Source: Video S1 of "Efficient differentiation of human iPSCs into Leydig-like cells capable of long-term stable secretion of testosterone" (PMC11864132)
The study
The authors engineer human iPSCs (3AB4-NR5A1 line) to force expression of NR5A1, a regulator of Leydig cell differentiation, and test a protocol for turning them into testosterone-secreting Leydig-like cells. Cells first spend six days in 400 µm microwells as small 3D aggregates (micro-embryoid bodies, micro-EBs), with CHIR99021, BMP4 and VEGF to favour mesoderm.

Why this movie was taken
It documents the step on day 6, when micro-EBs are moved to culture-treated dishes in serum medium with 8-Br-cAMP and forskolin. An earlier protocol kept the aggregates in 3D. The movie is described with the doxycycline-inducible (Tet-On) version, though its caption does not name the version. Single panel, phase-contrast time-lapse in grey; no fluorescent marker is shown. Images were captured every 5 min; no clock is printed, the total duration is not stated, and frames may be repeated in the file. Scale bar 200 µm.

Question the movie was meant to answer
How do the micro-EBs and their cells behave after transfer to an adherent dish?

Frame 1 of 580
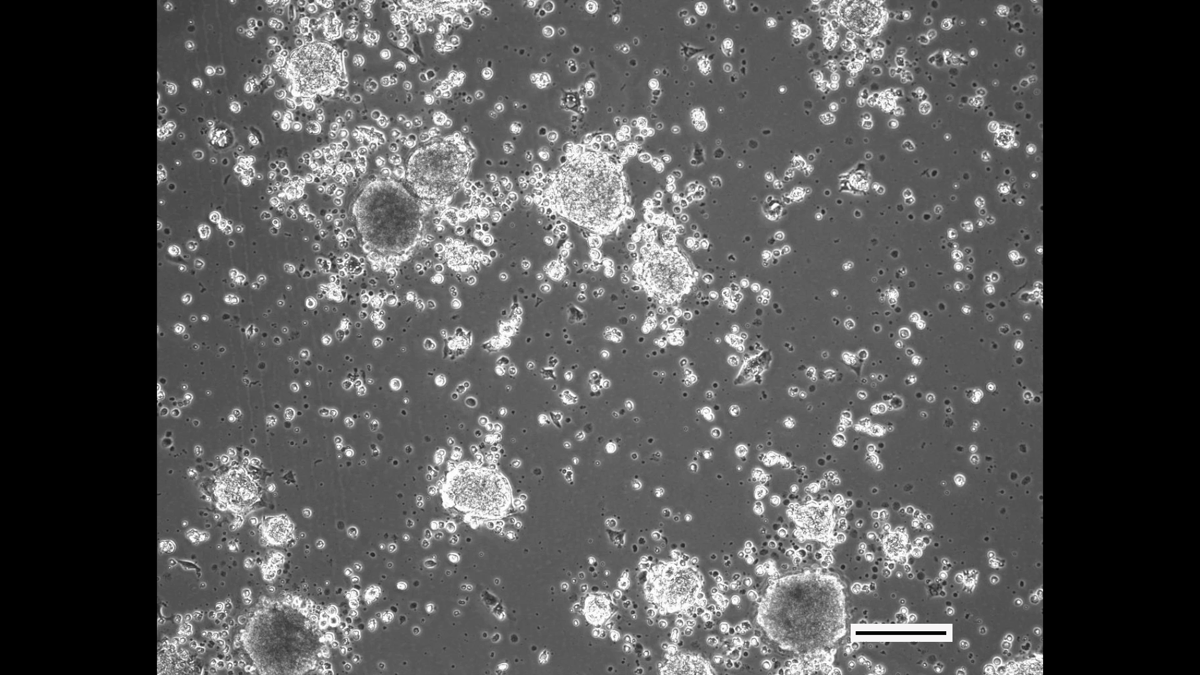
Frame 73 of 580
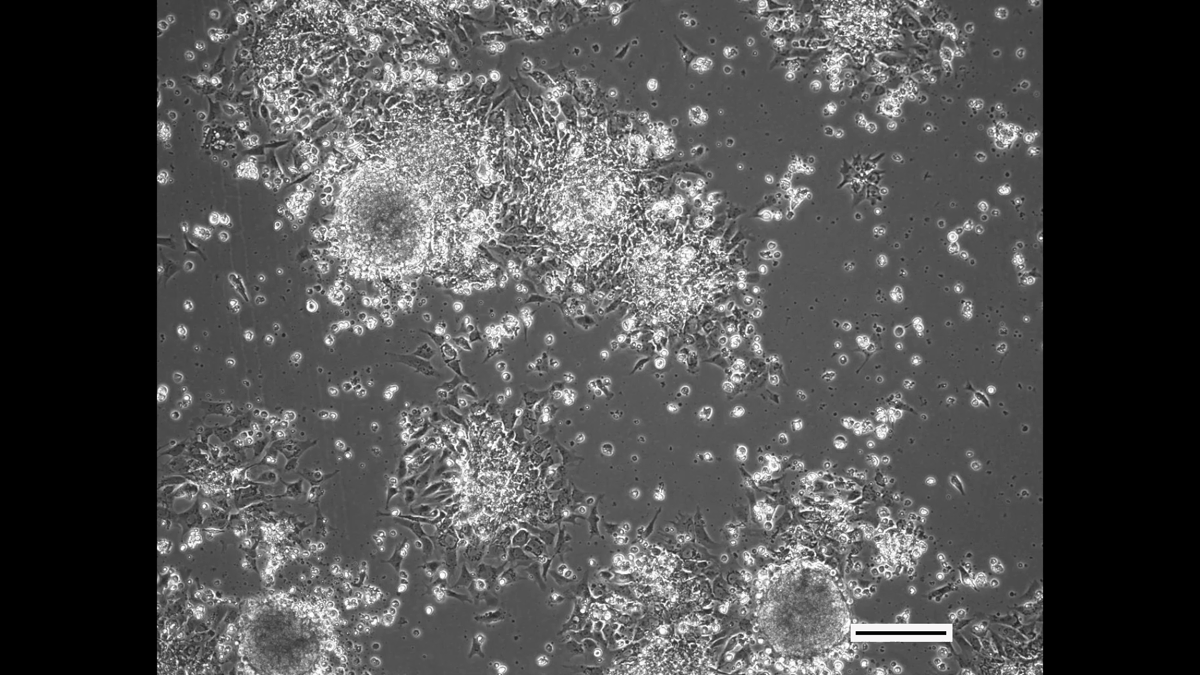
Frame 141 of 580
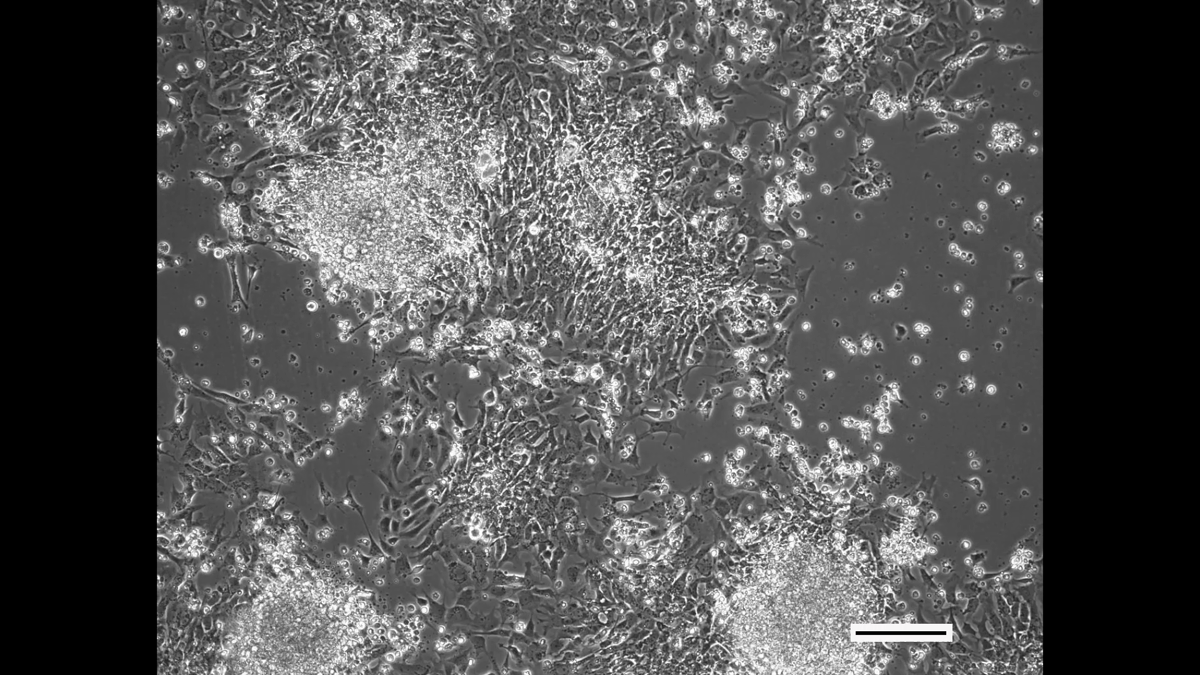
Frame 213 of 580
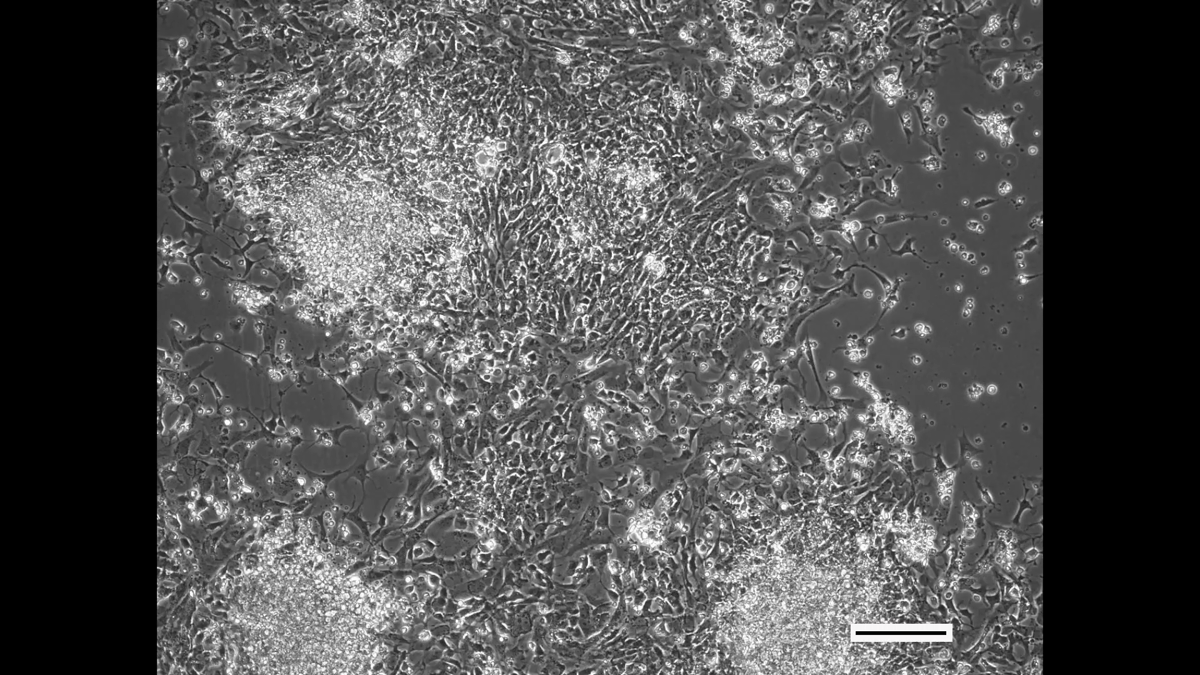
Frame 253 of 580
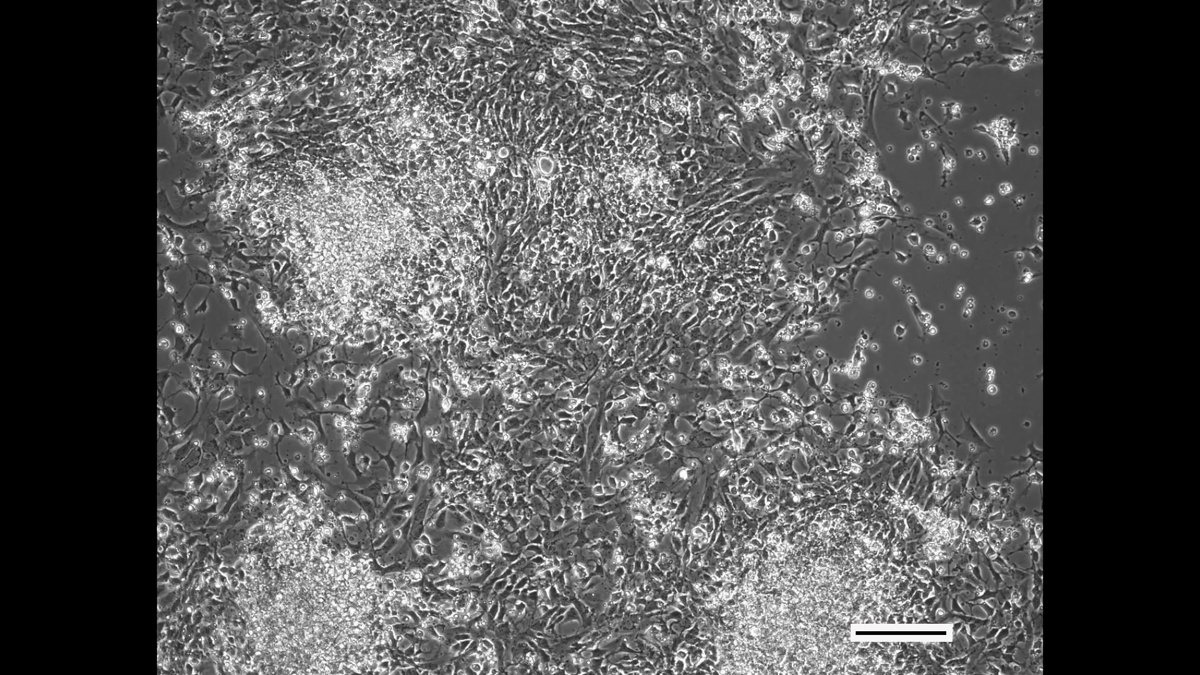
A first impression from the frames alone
Thick micro-EBs wait, then loosen and expand abruptly as round granular masses, one after another. Seen: these aggregates keep compact dark cores while paler neighbours have already formed skirts. Then the core brightens and the outline expands within few recorded images. The lower right one stays nearly round with a distinct border and a surface of many small bright grains, rather than sending out a radial skirt first. The upper one, touching an already spread neighbour, yields before the two isolated ones. Inference: this looks like delayed loss of cohesion (jamming to fluid, or cadherin weakening) followed by slumping, not simply slower edge crawling. Contact with a spread neighbour may advance it. A different option is hydration or swelling: forskolin is known to swell some epithelial organoids through cAMP-driven fluid secretion. Phase contrast gives footprint, not volume.

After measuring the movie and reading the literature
Dark, compact cell balls flatten later than neighbours
In one movie, three of three dark, compact stem-cell balls stay round for a while after landing on the dish and then clear and widen gradually, while paler neighbouring clumps are already spreading.

The tests that would settle the cause, height imaging, drug or cadherin perturbation and a second movie, are not available. What follows is description of three aggregates in one field, plus inference.

After six days in microwells, the aggregates are put on adherent plastic. The first reader saw dark, compact ones wait, then expand abruptly as granular round masses, and proposed a sudden loss of cohesion.

The waiting is real in three of three. Core brightness is flat, then rises persistently from file frames 57, 85 and 85; other circle sizes move this by up to 20 frames but keep the upper one first. A pale aggregate has a skirt of flat cells by frames 17-29, and most pale cores are bright from the first image. The lower right aggregate stays round and granular as it widens.

The abruptness is not real. Each image is repeated four times, and clearing takes about 18 to 27 distinct images, roughly 6 to 9 hours if the 48 hours in the supplement apply. The outline changes slope in two of three, not in the upper one. 'One after another' holds only for the upper aggregate.

I expected flattening from the edge inward. Ring timing gives that order in two of three; the lower left is reversed, so I do not claim it. The dark aggregates are also not strictly still: shading drifts about 10 and 13 pixels in two, which leaves weak attachment open.

For the fluid-transition idea, the evidence is mixed. Coarse correlation falls, and dark marks inside the lower right aggregate persist to frame 57 and then fade. But cell-scale correlation does not fall, and pale aggregates show similar values. Loss of optical shade explains this equally well, so softening is neither shown nor excluded. Swelling is unlikely: flattening at constant volume suffices and no lumen is seen, but volume was not measured.

Contact with a spread neighbour cannot be judged: the one touching aggregate was first but also smaller. Medium changes, including loss of Y-27632, act on all alike.

The paper reports that EBs adhere, lose their spherical shape and release cells; its figures skip from day 6 to day 17, and Figures S1 and S3 and the graphical abstract do not show the step. The nearest paper opened already describes slower wetting by solid-like spheroids. What remains new is small: dark micro-EBs in this protocol join the monolayer late. Most likely this is ordinary delayed spreading, its trigger unknown.

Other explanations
1. Late attachment (on loose or dead cells, or poor contact) causes the lag. For: flat baseline, rounded cells around rims, slow drift of shading in A and C (10-13 px by frame 73), which allows weak attachment. Against: B drifts little; no free rolling seen. It is a sub-case of delayed spreading. About 40% as main cause of the lag.
2. Loss of cohesion inside the core (jammed to fluid). For: B's marks persist, then vanish near frame 65; coarse correlation falls (B 0.91 to about 0.6-0.75; C 0.86 to about 0.5-0.7), and P1 falls 0.84 to 0.55 as it brightens. Against: cell-scale correlation does not fall (B 0.55 to 0.45-0.5; A rises from 0.46 to about 0.6 before falling back); pale controls sit at similar values, so loss of shade explains it equally well. About 15%.
3. Forskolin swelling: a sphere growing from 97 to 170 um radius needs about 5.4-fold volume; no lumen seen and cells become resolvable. Volume not measured. Below 5%.
4. Medium change (Y-27632 dropped; serum, 8-Br-cAMP, forskolin added): shared by all neighbours, so cannot alone explain differences; no control movie.
5. Contact with a spread neighbour advances onset: A touches P1 and is first, but is also smaller by eye (about 150 versus 190 um for B). 1 against 2, confounded; cannot tell.
6. Focus or encoding: repeats make changes look stepped; different onsets in one stable field argue against focus.

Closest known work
Nearest: PMC12442610 (opened, passages): spheroid wetting, states that solid-like spheroids spread more slowly and shows late spreading on laminin. Same: cohesion and adhesion govern when round aggregates spread. Different: breast cancer cells with RAB5A; core softening measured.
PMC5691206 (opened, passages): spreading through a precursor monolayer; like the pale skirts, unlike B's round granular front.
PMC1397876 (opened, passages): ovarian spheroids flatten to plaques in 24 h; two time points.
PMC5018318 (opened, passages): iPSC EBs adhere on day 1, outgrowth on day 4; no time-lapse.
PMC11942067 (opened, passages): stem-cell spheroid spreading depends on substrate and Piezo1.
Left as new: only that 3 of 3 dark micro-EBs in this protocol lag their pale neighbours. A search found no print of that, but it is a variant of known behaviour.

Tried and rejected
Rim-first as a general rule: rejected after ring-by-ring timing, 2 of 3 with C reversed. 'Spheres sit perfectly still': withdrawn after chained tracking. Per-angle edge tracking: falls on pale aggregates that visibly grow, so not used. Rim-peak radius: fails after about frame 125 in B. Coarse correlation as fluidisation test: not specific. Internal-motion script failed on a library option, replaced; a first version of the ring test returned nothing, rerun as a check. Timing from sparse cells did not settle 5 versus 20 min. Size as sole predictor: large P2 is bright from frame 1 while smaller A is dark.

